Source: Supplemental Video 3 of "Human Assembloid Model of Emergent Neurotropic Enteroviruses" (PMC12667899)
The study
The authors join human spinal cord/hindbrain organoids (hSpO, from induced pluripotent stem cells) to 3D cultures of human skeletal muscle (hSkM, from myoblasts), and use these assembloids to study three enteroviruses associated with paralysis: poliovirus, EV-D68 and EV-A71.

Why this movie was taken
It is the EV-D68 example in a set that also covers uninfected, poliovirus and EV-A71 assembloids. EV-D68 (2014 outbreak strain US/IL/14-18952, 10^5 PFU) was added on top of the hSpO region. Three panels, left to right: day 0 (baseline, before virus), day 2 and day 8; the methods say the same fields were imaged at each time point. Greyscale transmitted-light images, no fluorescent marker, 10x objective, 37°C. Each recording lasts 2 min (printed clock 0 to 120.156 s), acquired at 14.7 frames/s. Imaging fields were 931 µm wide; the scale bar length is not stated for the movie. No structures are labelled in the frames.

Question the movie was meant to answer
Does the muscle move spontaneously in each recording, and how does any movement compare between day 0, day 2 and day 8?

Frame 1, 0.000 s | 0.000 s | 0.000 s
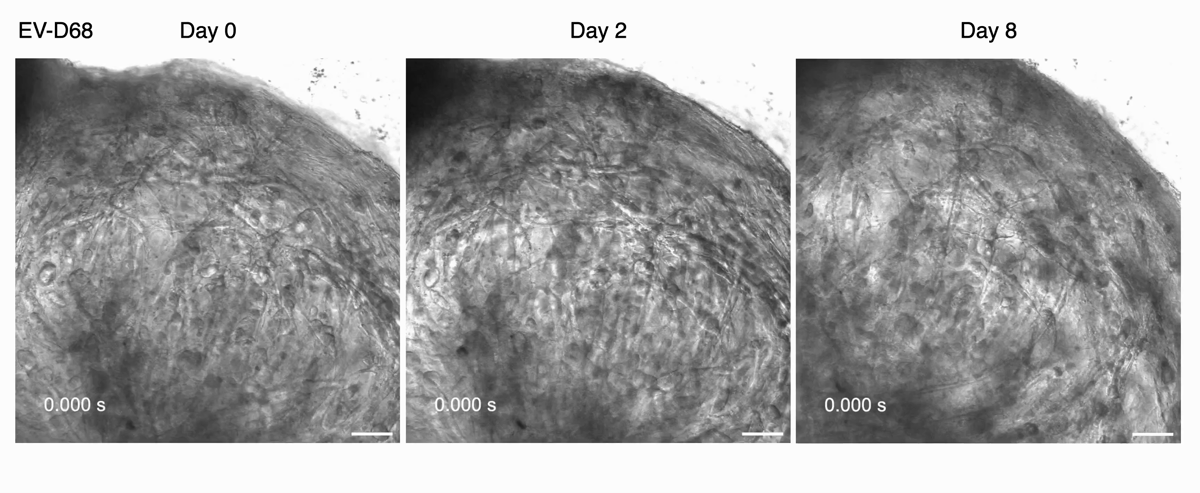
This assembloid is a miniature motor circuit: a human hindbrain/spinal cord organoid fused to human skeletal muscle. In such assembloids, motor neurons send axons into the muscle and release acetylcholine, and the depolarised myotubes release stored calcium, so actin and myosin shorten them. Visible twitching therefore reads out the whole chain, although cultured myotubes can also contract without neural input. EV-D68, linked to acute flaccid myelitis, was added on the spinal side after the day 0 recording. It could silence the muscle by disabling motor neurons, their synapses or the myotubes themselves, and movement alone cannot say which.

At day 0 the tissue is a dense mat of elongated, partly aligned cells, probably myotubes with supporting cells, which bundle along the curved free margin. The opaque mass at one corner may be the neural side or simply thicker tissue. By day 2 this architecture persists, with recognisable landmarks and no gross tissue loss. By day 8 the marginal bundles look less distinct and the interior more mottled, which could reflect remodelling or injury, but a shifted field or focal plane would do the same. One still cannot show contraction, so function at all three ages remains open.

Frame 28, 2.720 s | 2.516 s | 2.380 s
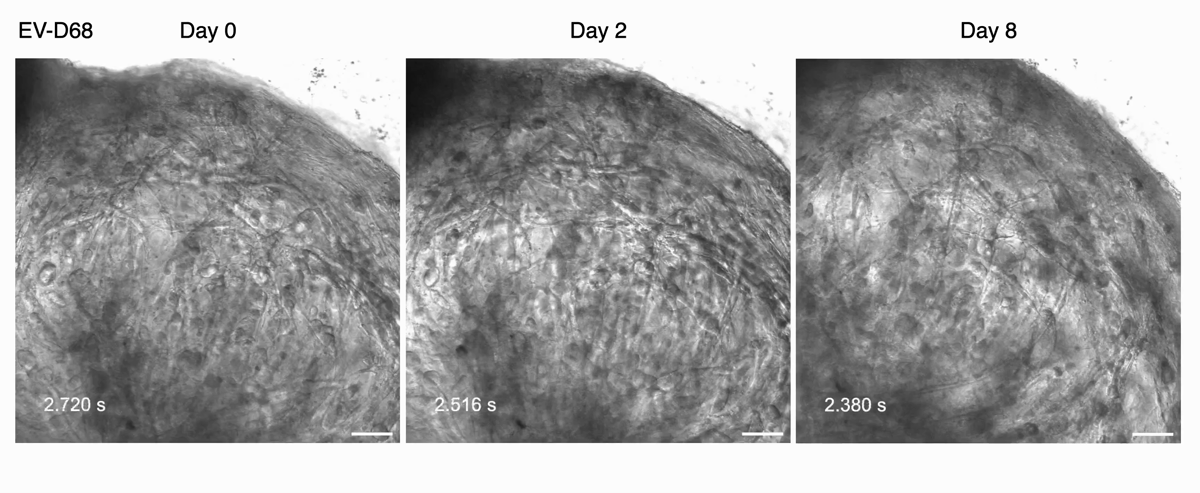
The day 2 muscle opens its recording already contracted. Fibres in the deep interior, below the oval cell, begin about 2.4 µm from their resting place and let go partway within the first second or so, as expected when released calcium is pumped back into the sarcoplasmic reticulum. The pull is local: the marginal bundles stay nearly in place. The crossing fibres beside the round cell also shift slightly at about 0.7 s.

No comparable contraction is visible at day 0 or day 8. That early quiet carries little weight, because compression nearly freezes the picture from about 1 to 2.7 s and would hide small twitches. Spontaneous contraction in such cultures is intermittent, so the day 0 muscle may only be between bursts.

Two days after EV-D68 was added, at least some myotubes can therefore still shorten and relax. Whether a motor neuron drove this pull, or the myotubes fired by themselves, movement alone cannot say.

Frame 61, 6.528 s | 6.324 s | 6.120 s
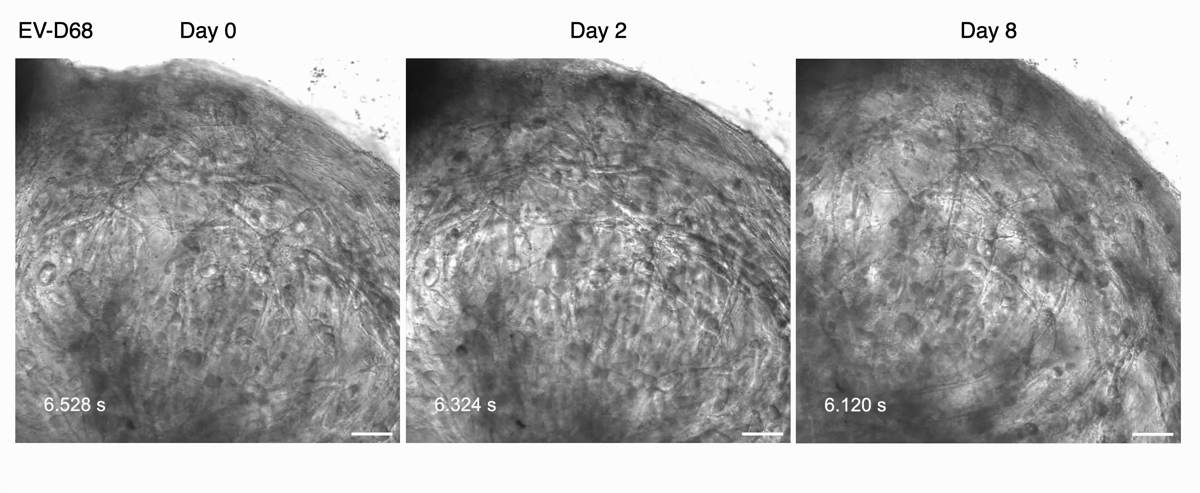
Twitching is visible at day 0 and day 2. In the virus-free day 0 muscle, a bundle running inward from beneath the free margin is pulled about 1 µm deeper at 5.8 s and springs back within a second. This is the first clear sign that the baseline muscle contracts. The day 2 muscle is busier: the deep interior pulls again at about 2.9 s, the crossing fibres give a small twitch near 3.6 s, and fibres under the margin move about 1.5 µm at 5.2 s and stay displaced for roughly a second.

The three day 2 sites move at different moments, so each is probably a separate set of myotubes with its own trigger. A brief twitch suggests a single calcium release, and the longer pull suggests several releases fused together, although calcium was not imaged.

The day 8 muscle shows no twitch. A few seconds of quiet could still be a pause.

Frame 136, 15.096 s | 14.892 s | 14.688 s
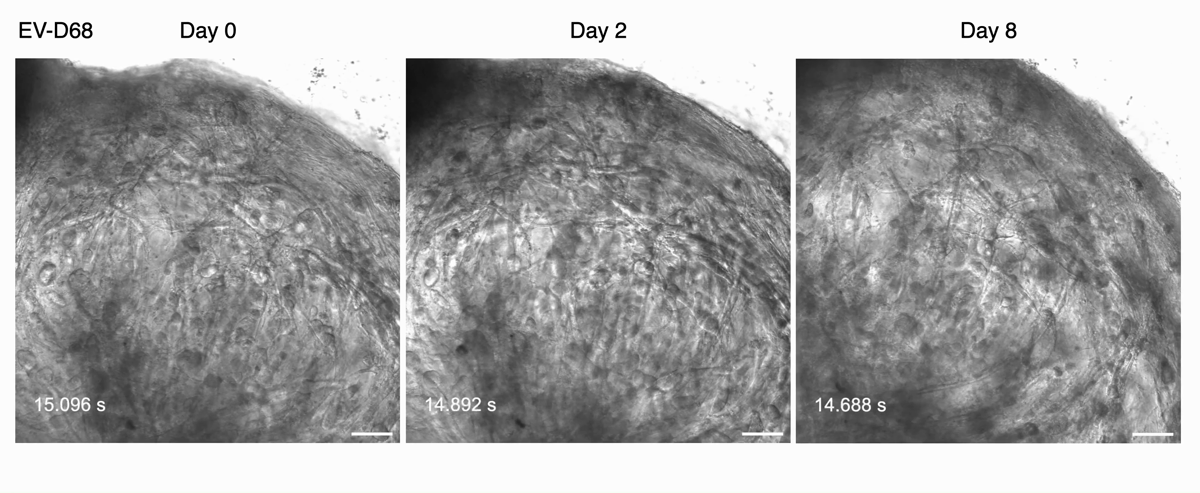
The day 0 muscle twitches repeatedly. Its bundle beneath the margin is drawn inward by about 1 µm at 7.9, 9.7, 12.2 and 12.9 s, returning to the same position each time, so these are complete contraction and relaxation cycles and not a creeping change of shape. The day 2 muscle goes on contracting at all three of its active sites: under the margin at 7.2, 8.4 and 13.6 s, in the deep interior at 8.6 s with a pull of about 1.7 µm, and at the crossing fibres at 14.5 s.

Infection has therefore not silenced the muscle by day 2. In other cell systems one enterovirus replication cycle takes several hours, so two days leaves time for several rounds of spread, yet enough of the contractile chain survives here to move tissue. Some units may already be lost without showing.

The day 8 muscle remains still while both earlier recordings show several twitches, which begins to separate it from them.

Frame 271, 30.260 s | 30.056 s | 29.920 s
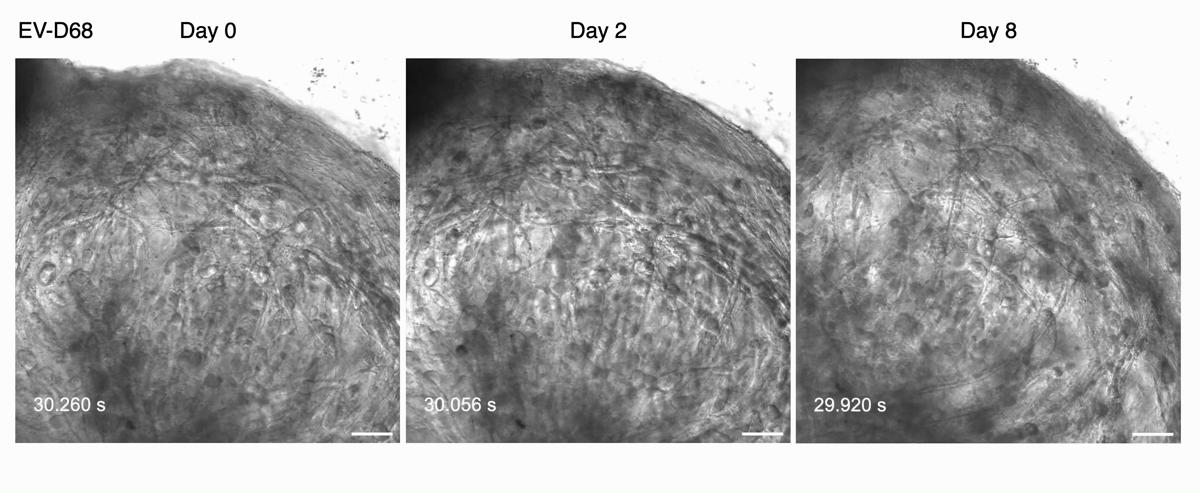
The day 2 muscle makes its strongest and longest contraction so far. The deep interior is pulled by 3 µm or more at about 16.8 s and stays largely displaced until about 19 s, dragging the pale tissue near the oval cell with it, before separate twitches follow at 20.6 and 22.2 s. A pull of this length suggests twitches fused by repeated excitation, as in a brief tetanus, although no electrical or calcium signal was recorded. The bundle under the margin fires to its own timing, with several pulls of up to about 2 µm between 18 and 25 s.

At day 0 the marginal bundle twitches in a cluster near 17 to 18 s and again at 21.9 s, by about 1.5 µm. In other spinal cord and muscle assembloids, curare stops such spontaneous contractions (PMC12590865), so motor neuron bursts are a plausible driver. Muscle grown alone in 3D can also twitch (PMC6516829).

The day 8 muscle has not moved over the same half minute.

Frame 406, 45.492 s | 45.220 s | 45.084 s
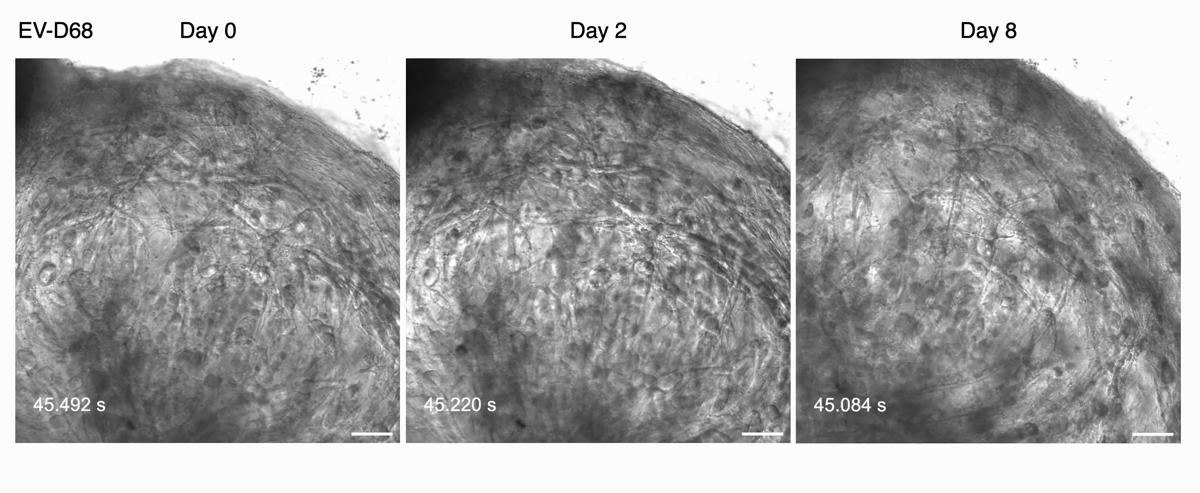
The day 0 muscle contracts more strongly, showing how the bundle shortens. At 37.3 s, and again at 40.4 and 44.0 s, the part beneath the free margin is pulled about 2 µm inward while fibres roughly 0.45 mm deeper move about 1 µm toward the margin. Two ends drawn together at once are the signature of a bundle actively shortening, by about 3 µm here, and rule out drift of the whole tissue. The contraction at 37.3 s is held for about a second and the one at 44.0 s is a quick twitch, so the same fibres give both kinds of response.

The day 2 muscle is quieter, with twitches of the deep interior at 32.1 and 39.3 s and small ones at the crossing fibres, then little from about 42 to 45 s. Such lulls show why a few quiet seconds cannot be read as paralysis.

The day 8 muscle has now been still for 45 s, longer than any lull in the day 0 or day 2 recordings so far.

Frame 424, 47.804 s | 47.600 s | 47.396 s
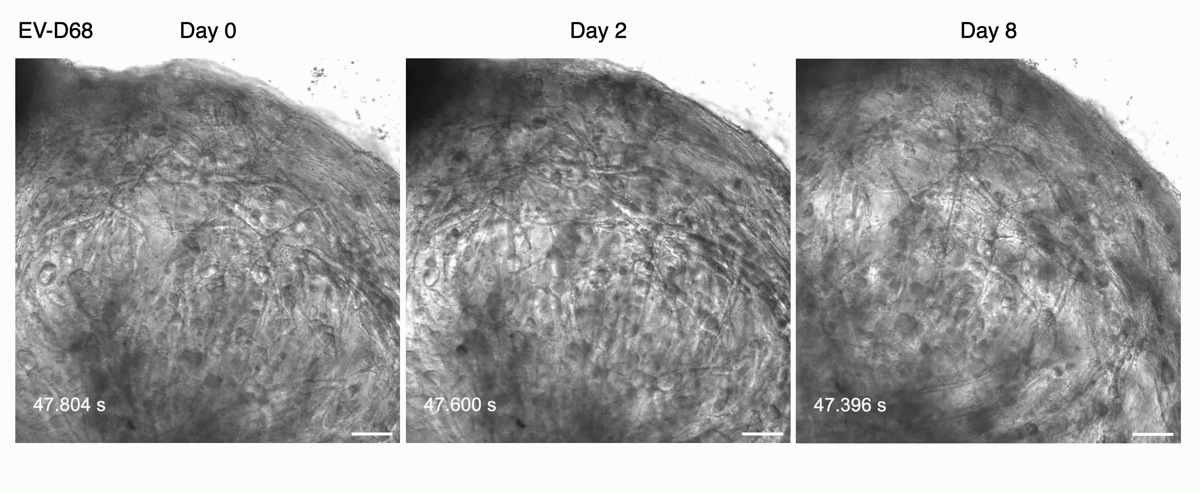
The day 2 muscle ends its lull. Fibres under the free margin twitch at 46.9 s and then pull by more than 2 µm as a second contraction builds near 47.6 s, and the crossing fibres shift by about 1 µm at 46.9 s. The deep interior stays relaxed throughout, so the active sites are not driven as a single unit. Separate motor neurons, or separate groups of myotubes pacing themselves, would both give this pattern.

At day 0 the marginal bundle gives two small twitches, at about 46 and 47 s, each below 1.2 µm. They are weaker than the pull at 44 s. Fewer fibres taking part, or less complete calcium release, could account for the difference.

The day 8 muscle still shows no twitch.

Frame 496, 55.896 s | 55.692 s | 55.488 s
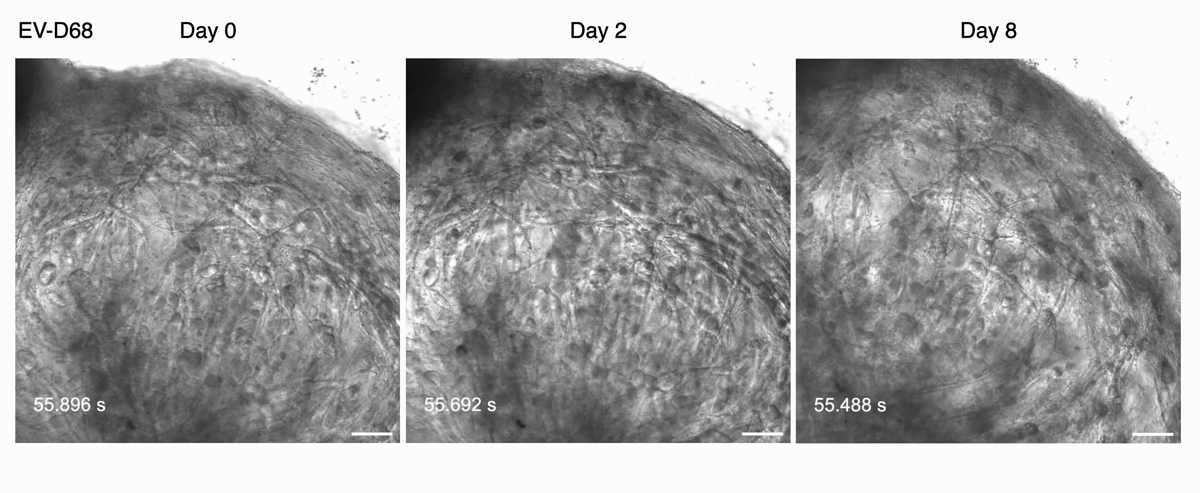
The muscle produces another sustained contraction at day 2. The deep interior is displaced by about 2.5 µm from roughly 51.3 to 52.7 s, then returns, while the bundle under the margin twitches separately at 53.8 s. At day 0 the marginal bundle rises more slowly to about 1.5 µm near 52 s and takes over a second to complete its cycle. The two recordings were made on different days, so their similar timing is chance.

The full return after each pull matters for infection. Injured myotubes flooded with calcium would be expected to lock short in contracture, and the day 2 fibres instead relax to where they began. Calcium clearance therefore probably still works in these fibres, and their attachments hold against repeated pulling. Other infected cells could be failing without moving the tissue.

Neither a twitch nor a held pull appears in the day 8 muscle.

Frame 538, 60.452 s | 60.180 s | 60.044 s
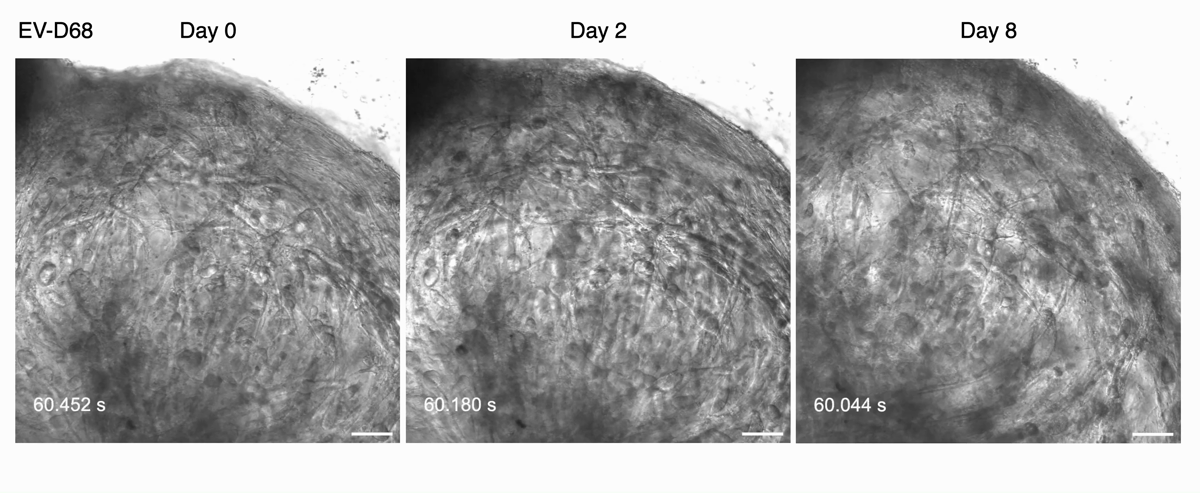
The muscle twitches on day 0 and day 2 right up to the halfway point. The day 0 bundle beneath the margin moves about 1 µm at 57.1 s and slightly more at 60.3 s. At day 2, a marginal strip of fibres contracts near 56 s, fibres under the margin at 57.3 and 59.4 s, the crossing fibres at 57.9 s and the deep interior at 58.6 s, the last by about 2 µm. Activity passing among separate sites within a few seconds suggests several independent contractile groups, although a shared neural network firing them in turn cannot be excluded.

The day 8 muscle has completed a minute without a detectable twitch. It could lack effective motor drive, working synapses or excitable myotubes. Driving the muscle directly, for example with acetylcholine or electrical pulses, would help separate these.

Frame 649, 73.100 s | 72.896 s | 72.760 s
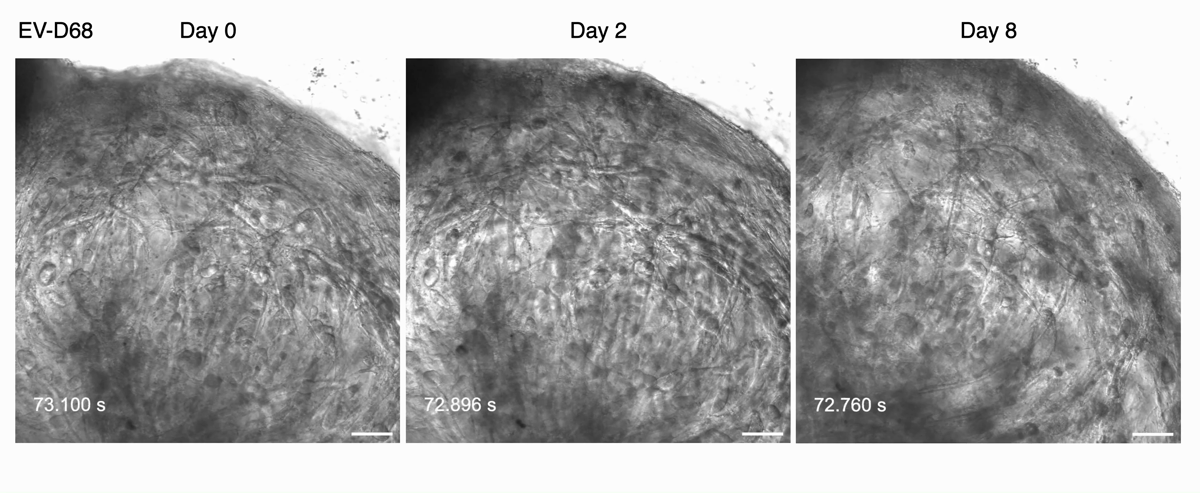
The day 0 muscle brings in a second contractile group. From about 60.6 s, interior fibres more than half a millimetre from the marginal bundle give small pulls of 0.6 to 0.8 µm every 1 to 3 s, mostly out of step with the marginal bundle, which makes its own larger twitches at 64.4 and 65.4 s. Regular repetition could come from a rhythmically firing motor neuron or from myotubes pacing themselves.

The day 2 muscle is at least as active. Its deep interior pulls by about 2 µm at 61.0, 65.6 and 69.9 s, the crossing fibres twitch four times between 61 and 68 s, and fibres under the margin move repeatedly. Neither the size nor the frequency of movement has fallen two days after EV-D68 was added, although displacement is not force.

The day 8 muscle stays still. Against such frequent activity earlier, a chance pause is becoming an unlikely explanation.

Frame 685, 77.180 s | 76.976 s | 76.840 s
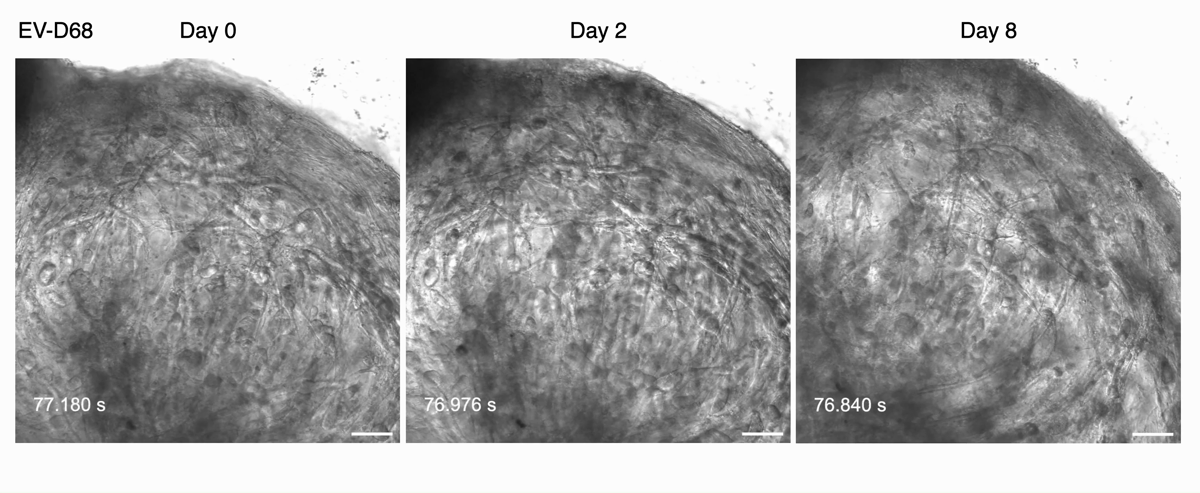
The day 2 muscle makes the strongest contraction seen so far. At 74.7 s the deep interior is pulled by about 4 µm, building and relaxing within roughly 1 to 2 s, and about half of the visible tissue is dragged with it as the pull spreads passively through neighbouring cells and matrix. Fibres under the margin follow with their own twitches at 75.6 and 76.7 s. Many fibres must be shortening together to load so much tissue, which fits a synchronous burst, whether from motor neurons or from coupled myotubes.

At day 0 the marginal bundle contracts strongly at 77.0 s, by about 2.4 µm, after several seconds with only small movements at the second site.

The day 8 muscle shows no local pull and no dragging of neighbouring tissue. Weak tension that does not move the tissue would remain invisible.

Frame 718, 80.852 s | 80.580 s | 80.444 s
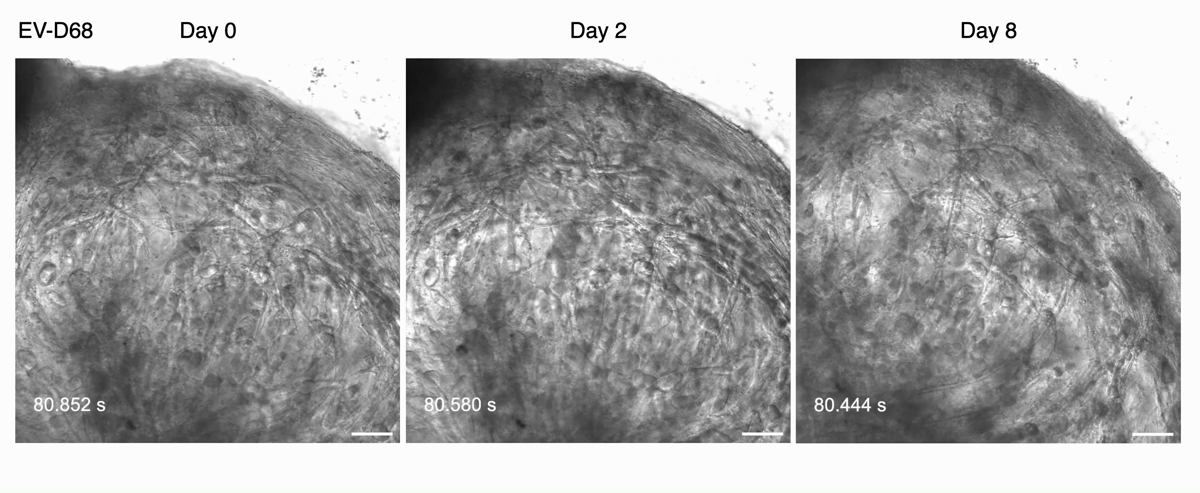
The muscle continues to twitch at day 0 and day 2. The day 0 marginal bundle relaxes from its strong pull by about 77.6 s and gives a smaller twitch at 78.3 s, while the second interior group contracts at 79.0 and 79.9 s by up to 1 µm. A large response followed by a smaller one shows that contraction strength varies from one event to the next, probably through the number of fibres recruited or incomplete recovery between firings.

At day 2, fibres under the margin twitch at 77.6 s and the crossing fibres at 80.5 s, by about 1.5 µm. The deep interior rests after its large contraction, so the muscle's active sites still come and go independently.

EV-D68 was placed on the spinal side, and by day 2 it may have reached neurons, muscle, both or neither, but this muscle still contracts. The day 8 muscle remains motionless.

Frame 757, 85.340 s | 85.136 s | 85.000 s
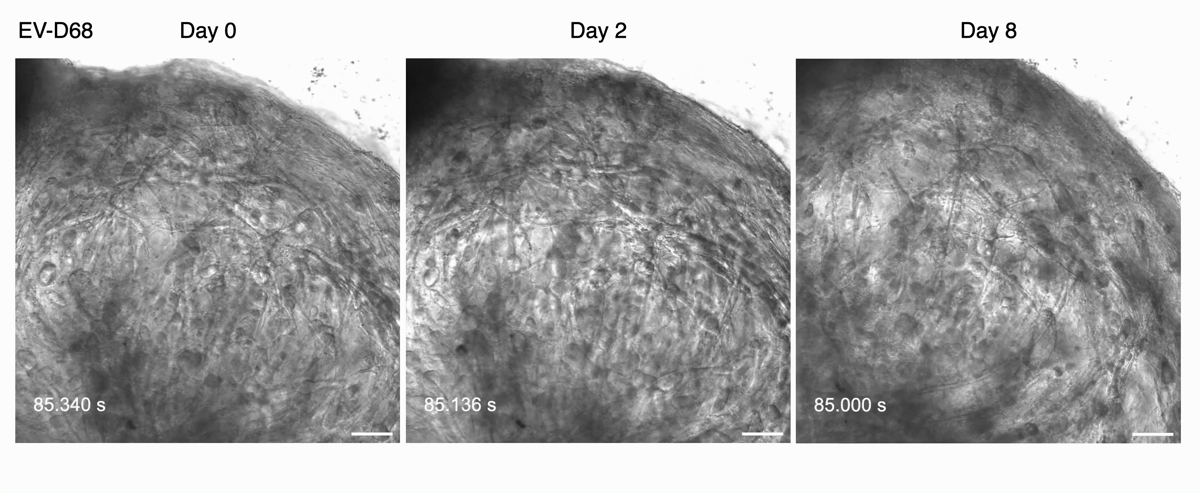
The day 0 muscle fires a pair of strong contractions, at 82.3 and 83.5 s, drawing the marginal bundle inward by about 1.9 and then 2.3 µm. The second pull is the larger, so a second volley may have recruited more fibres or added to calcium left from the first. At day 2 the activity is milder: the crossing fibres pull about 1.3 µm at 82.3 s, and a marginal strip moves slightly near 84.7 s.

The day 8 muscle does not twitch. A silent muscle could still have connected synapses, because at other neuromuscular junctions resting terminals leak single packets of acetylcholine that are too small to trigger an action potential. Terminals that had failed, or myotubes that had lost excitability, would look the same.

